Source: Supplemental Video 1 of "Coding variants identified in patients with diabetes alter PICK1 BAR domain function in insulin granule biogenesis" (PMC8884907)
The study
The authors study PICK1 variants found by exome sequencing of Danish patients with type 2 diabetes, and test what PICK1 and these variants do in insulin granule formation, using insulin-producing cell lines, mouse beta cells and purified protein with liposomes.

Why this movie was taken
To follow PICK1 and insulin granules together in living cells. It shows part of a GRINCH cell, an INS-1 insulin-secreting line stably expressing human proinsulin with superfolder GFP in its C-peptide (hPro-CpepsfGFP), transiently transfected with PICK1-mCherry. Colours are presumably as in the matching figure: hPro-CpepsfGFP magenta, PICK1-mCherry cyan, overlap whitish. Live confocal z-stacks covering 0.5 µm in depth, merged; cells in Krebs-Ringer solution with 11 mM glucose, no acute stimulus described. One panel, 62 frames. Recordings lasted 2–4 min per session; the frame interval and scale of this file are not given, and no clock or scale bar is visible in the frames supplied.

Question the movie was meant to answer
How are PICK1 and proinsulin puncta positioned relative to each other, and does this relation stay the same or change over time?

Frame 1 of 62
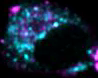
This insulin-secreting cell makes proinsulin in the ER, passes it through the Golgi and packs it into granules budding from the trans-Golgi, where it is processed to insulin and C-peptide. Because sfGFP sits in the C-peptide, it follows cargo before and after cleavage and cannot alone tell young granules from mature ones. PICK1 is cytosolic but binds membranes through its dimeric, crescent-shaped BAR domain. Earlier beta-cell work places it beside the trans-Golgi and on immature granules together with ICA69, and without ICA69 on mature granules, with its signal declining toward the cell periphery (PMC3635858). The movie asks whether PICK1 rides with cargo, sits beside it, or comes and goes.

At the start, most PICK1 is on structures rather than diffuse: elongated patches and puncta lie along the unlabelled nucleus and crowd the wide cytoplasm to one side, probably the Golgi region and granules leaving it. The association is mixed. Some puncta there carry both proteins, other PICK1 patches hold little cargo or adjoin cargo-rich spots, and the brightest cargo masses at the cell edge have little PICK1. Those masses may be stored mature granules, or parts of untransfected neighbours. Overlap at this resolution could mean a shared membrane or merely close neighbours; whether the pairs move together will help separate these.

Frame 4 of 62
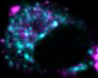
PICK1-bearing membranes are rearranging within a few frames, while the larger compartments hold their place. The PICK1 band beside the nucleus is continuous at first, then separates into two clusters that stay apart. This could be a tubular or clustered Golgi-derived membrane dividing, or neighbouring granules spreading out; a 0.5 µm slab cannot exclude part of it tilting out of view. Above it, a spot where cargo and PICK1 were blended now shows a cargo-rich patch with a punctum containing both proteins at its edge, so some of the earlier overlap was probably close neighbours.

Near the cell margin, two small PICK1 puncta with weaker cargo signal shift outward together in small steps. Their shared direction suggests a common track or local cytoplasmic movement more than independent diffusion. The bright spot against the nucleus barely moves, and the big cargo masses stay put and remain poor in PICK1, as expected of a stored or neighbouring-cell pool.

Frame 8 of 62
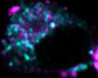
PICK1-bearing membranes keep remodelling while their neighbourly relation to cargo holds. Beside the cargo-rich patch in the probable Golgi region, the punctum carrying both proteins draws out within a frame into a strand, which then curves and meets the PICK1 patch near the nucleus. The cargo-rich patch stays alongside without taking on PICK1. This could be a PICK1-coated tubule on a Golgi-derived or budding membrane, or granules lining up closer than the microscope resolves.

Further along the nucleus, the elongated PICK1 patch draws in to a compact punctum and dims modestly, leaving weaker spots along the edge; most of its PICK1 stays put. The bright punctum beyond it creeps along the nuclear edge with both signals still together, which favours a shared carrier over chance overlap.

Near the marginal PICK1 structure, two cargo puncta become distinct without merging with it. Both roughly double in brightness at the same step, so they probably moved into the thin slab together rather than filling with cargo. Of the marginal pair noted earlier, one disappears while the other stays almost still, so their shared outward motion was not sustained.

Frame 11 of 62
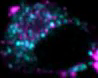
PICK1 is gathering into discrete puncta where it looked continuous, and these keep different cargo contents while lying side by side. The strand beside the nucleus loses its hooked tail and becomes a short row: PICK1-rich puncta at each end, with a cargo-containing, blended segment between them. It could be a tubule pinching into carriers, but the row would look the same if it had been a chain of close granules all along, so the strand is weaker evidence for a tubule than I suggested.

In the thin rim of cytoplasm between the nucleus and the cell edge, a hazy PICK1 patch also gives way to separate puncta, with small cargo spots between them. PICK1-bearing membranes may be dispersing there or moving into the slab.

The bright double-positive punctum at the nuclear edge holds its place. Its cargo lies slightly to one side of its PICK1, but the offset is at the limit of what this movie can separate, so one carrier and two touching ones remain equally possible. The large cargo masses still show little PICK1.

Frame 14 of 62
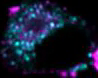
PICK1-bearing carriers keep regrouping around a core that they largely avoid. In the middle of the wide cytoplasm, cargo is diffuse and nearly as strong as in its surroundings, yet PICK1 is less than half as strong as in the puncta-rich zone around it. The core could be Golgi or ER membrane holding proinsulin. In earlier staining, PICK1 lined the trans-Golgi or was enclosed by Golgi markers rather than coinciding with them (PMC3635858; PMC3635866), which fits, but no Golgi marker is present here.

In the row beside the nucleus, the outer PICK1-rich punctum stays compact, while the one nearest the nucleus dims and gives way to mixed PICK1-cargo spots. That fits small carriers shuffling within a crowd better than a tubule completing fission. Below the row, PICK1 haze gives way to a distinct, cargo-poor punctum, and in the thin rim of cytoplasm beside the nucleus another compact PICK1 punctum appears where there had been faint signal.

The bright double-positive punctum at the nuclear edge barely moves. PICK1 signal overall has fallen by about a fifth since the start while cargo is steady, as expected of mCherry bleaching, so gradual dimming need not mean PICK1 leaving membranes.

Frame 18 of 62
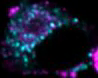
PICK1-bearing membranes separate and reassociate over a few frames, so the neighbourly relation persists while individual partners change. Below the row beside the nucleus, a broad PICK1 patch stretches, then yields two parts: a bright punctum that moves up against the row and stays there, and a fainter one left behind. This could be one membrane dividing or two touching carriers parting; the contact with the row looks like docking or crowding, as fusion cannot be resolved.

The nearby cargo-rich patch remains poor in PICK1 but is now flanked by double-positive spots on both sides. If it is trans-Golgi, PICK1 may be favouring budding domains or granules at its border, though that remains a guess.

In the thin rim of cytoplasm beside the nucleus, the new PICK1 punctum brightens despite the general fading of PICK1-mCherry, gains weak overlapping cargo signal, and creeps slightly outward. Recruitment of PICK1 or a carrier settling into the slab would both do this. The nuclear-edge punctum and the marginal PICK1 structure hold their places, so only some associations are brief.

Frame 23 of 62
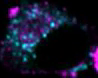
PICK1 carriers show both stable residence and abrupt loss. In the thin rim beside the nucleus, the compact PICK1 punctum stays nearly still for several frames, then loses about three quarters of its signal within one frame, leaving a faint mixed smear. At the same step, the double-positive spot beside the large cargo mass loses nearly half its PICK1 and about a third of its cargo signal. The other bright PICK1 puncta hold their brightness. Because both signals drop at the spot, a carrier moving partly out of the thin slab fits better than PICK1 alone coming off the membrane, and nothing here shows exocytosis.

Along the nuclear edge, a smaller double-positive punctum creeps toward the bright one, then halts short of it; both signals travel together, supporting a shared carrier. The bright punctum stays put and keeps its PICK1 but loses about a third of its cargo signal, with a separate cargo spot nearby, so part of its overlap was probably a neighbour.

In the probable Golgi region, two PICK1-cargo spots become more clearly bordered by cargo-rich signal, while PICK1 puncta below draw into a tighter row. This fits PICK1 occupying small domains or granules beside cargo-rich membranes, without proving budding.

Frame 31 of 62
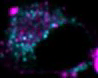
A cargo punctum and a PICK1 carrier become a close pair at the nuclear edge. The cargo spot was already beside the bright PICK1 punctum; over a few frames it brightens markedly and edges closer until the two signals nearly coincide, and they stay slightly offset at the end. Two touching granules, with the cargo one settling into the slab, fit this better than one granule newly coated with PICK1, though a single carrier with PICK1 on one side remains possible.

Within the cargo-rich area of the probable Golgi region, one PICK1 punctum stays put and becomes a compact, strongly double-positive spot. PICK1, allowing for bleaching, and cargo both rise by roughly a third, as when one carrier comes into focus; cargo concentrating on a PICK1-bearing membrane is less economical. Below, the brightest PICK1 punctum of the row dims midway by about a quarter in one frame and blurs into a diffuse cluster.

The double-positive spot beside the large cargo mass disappears in a single frame. In the thin rim beside the nucleus, a cargo-poor PICK1 punctum emerges close to where one was lost earlier, so that carrier may have returned rather than shed its PICK1. The marginal PICK1 structure persists, with cargo now overlapping its nuclear side.

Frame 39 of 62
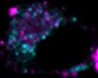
A PICK1 punctum makes a short outward hop near the cell margin. Beyond the row beside the nucleus, a punctum that appeared in the peripheral cytoplasm stays for two frames, elongates toward the margin, and within about two frames sits there with weak overlapping cargo signal. It is not the bright punctum of the row, which is still visible when the hopping one first appears, and a fainter punctum had occupied the same marginal site a few frames before, so its origin and even its overall direction are unclear. A short run along a microtubule is plausible, but insulin granules in beta cells mostly move back and forth without net direction (PMC9305484), and arrival near the margin does not show docking or release.

Other associations are short-lived. The strongly double-positive spot in the cargo-rich area vanishes within a couple of frames, leaving cargo spots beside a persisting PICK1 punctum. The pair at the nuclear edge loses both signals, yet a compact double-positive punctum appears near there later, so the same pair may have returned. In the thin rim, a PICK1 punctum fades for three frames and reappears almost in place, so some abrupt losses I described may be movement in depth rather than PICK1 leaving membranes. The marginal PICK1 structure persists beside its cargo puncta.

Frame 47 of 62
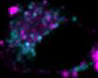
Some PICK1-cargo associations now last many frames while others break up. The double-positive punctum at the nuclear edge stays compact and gains cargo signal over several frames, then in the last step elongates, with cargo toward the cytoplasm and PICK1 on the other end. This again suits two touching granules, or one carrier with PICK1 confined to one side, better than an evenly coated granule.

In the row, the brightest PICK1 punctum creeps toward the cargo-rich patch and gains overlapping cargo signal, while its neighbours blur into a persistent cluster. It may be acquiring cargo, or lying over a cargo granule. The cluster beside the nucleus now holds about a sixth of all visible PICK1 against about an eighth at the start, although fading of dim puncta may exaggerate this, and its cargo signal is only about half that of the PICK1-poor core. The cargo-rich patch itself remains poor in PICK1. A second PICK1 punctum slides along the nuclear edge toward the same region.

The punctum at the cell margin fades within about three frames to a faint haze; release and movement out of the slab look alike here. The marginal PICK1 structure persists, and a clearer cargo spot settles on its nuclear side.

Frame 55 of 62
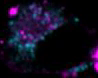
Individual partners keep changing while the PICK1-beside-cargo arrangement holds. At the nuclear edge, the cargo-PICK1 pair blends into one compact spot for a frame, then separates again with cargo on the same side. A lasting contact between two granules, or one carrier with PICK1 confined to one side, still explains this best; it dims at the end without breaking up. A separate PICK1 punctum now lies just further along the nuclear edge.

In the row, the bright double-positive punctum spreads within a few frames into a diffuse patch, which later resolves into PICK1-rich puncta with little cargo. Its overlap therefore did not last, which weakens my suggestion that it was acquiring cargo. The PICK1 punctum sliding toward that region stalls and ends slightly back along the nuclear edge, so its inward movement was not sustained. The adjacent cargo-rich patch separates into two distinct puncta, still poor in PICK1 beside the cluster.

In the thin rim, a PICK1 punctum nearly vanishes, then returns almost in place, and at the cell margin a PICK1 punctum flashes back for about a frame where one had faded earlier. Reappearance at the same sites again suggests movement in depth more than loss of PICK1. The marginal PICK1 structure persists but looks increasingly like a chain of puncta, probably clustered carriers.

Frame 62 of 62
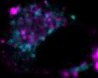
At the nuclear edge, the long-lasting cargo-PICK1 pair fades from view without visibly coming apart. It blends into one strip with the PICK1 punctum that already lay just along the edge; then both its cargo and its PICK1 fall to background within a frame or two, and the neighbouring PICK1 punctum remains and brightens. Loss of both signals together suits a carrier or contact moving out of the slab better than PICK1 leaving a granule, so how the partnership ended is not shown.

In the row, PICK1 puncta draw together, then spread into a branched cluster, leaving one punctum apart along the nucleus. The two adjacent cargo puncta stay side by side and poor in PICK1. In the thin rim, the PICK1 punctum dims, then brightens and shifts outward late. The marginal structure persists while cargo becomes clearer beside its far end.

Across the movie, PICK1 puncta keep gathering around a cargo-containing, PICK1-poor core while individual partners change. PICK1 signal has fallen by nearly two thirds while cargo is almost unchanged; diffuse PICK1 does not rise, so bleaching explains this better than release into the cytosol. The pattern fits PICK1 on Golgi-derived membranes or young granules, but neither budding nor PICK1 release from granules is resolved here.

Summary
Beta cells pack proinsulin into granules that bud from the trans-Golgi. PICK1, a membrane-binding BAR-domain protein, is known from earlier work to line the trans-Golgi and sit on insulin granules, most strongly away from the periphery (PMC3635858). Here PICK1 puncta and patches crowd the cytoplasm beside the nucleus (frame 1) and surround a core with diffuse cargo and less than half as much PICK1, clear by frame 14 and still present at frame 62. Within this arrangement puncta regroup continually, some within a frame. One compact PICK1-rich, cargo-poor cluster beside the nucleus grows from about an eighth to a sixth of visible PICK1. A cargo spot and a PICK1 punctum at the nuclear edge became a close pair between frames 23 and 31; a pair there, possibly the same one, was followed until it faded from view between frames 55 and 62. A PICK1 punctum made a short hop to the cell margin by frame 37, faded, and flashed back at frame 53. An elongated PICK1 structure near the margin and the large PICK1-poor cargo masses persisted throughout. PICK1 signal fell by nearly two thirds while cargo stayed steady, probably bleaching. Without a clock, times can be given only as frames, and budding, fusion and secretion were not resolved.

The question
The movie answers partly. PICK1 and cargo puncta lie together or side by side more often than chance, and the share of bright PICK1 puncta with cargo at the same spot shows no trend from frame 1 to frame 62. How much of this is full overlap cannot be given, because the file stores colour at half resolution and so exaggerates fine overlap. At a coarser scale the two separate: cargo fills the core, PICK1 surrounds it, and the PICK1-rich cluster beside the nucleus and the large cargo masses each hold mostly one protein. This arrangement lasts while individual partners change. Many abrupt losses are probably movement in depth: a PICK1 punctum in the thin rim beside the nucleus vanished three times (around frames 23, 36 and 51) and each time one returned close by. The movie cannot show whether PICK1 leaves maturing granules, because granules are smaller than the resolution, can leave the thin slab, and carry sfGFP both before and after proinsulin cleavage.

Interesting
1. An elongated PICK1 structure persists near the margin, away from the probable Golgi, with cargo beside it. It could be clustered granules, an endosomal compartment or an overexpression product. Its persistence is clear but its identity is not. Endogenous PICK1 staining with endosome and granule markers, or correlative electron microscopy, would test this.

2. Some PICK1 puncta carry little visible cargo, including the one in the thin rim beside the nucleus in frames 39 and 62. They may be endosomes, since PICK1 associates with Rab11-positive recycling endosomes in other cells (PMC4210090), or granules with dim cargo. I am moderately sure of the low cargo. Live Rab11 and granule-membrane markers would separate these.

3. The cargo-containing core stays PICK1-poor while PICK1 puncta surround it. In earlier staining PICK1 lay on the sides of trans-Golgi structures and moved onto them when budding was blocked (PMC3635858). The pattern here is clear; that the core is Golgi is a guess, since ER could look the same. A trans-Golgi marker with a pulse-labelled proinsulin reporter, imaged by fast volumetric super-resolution, could test it.

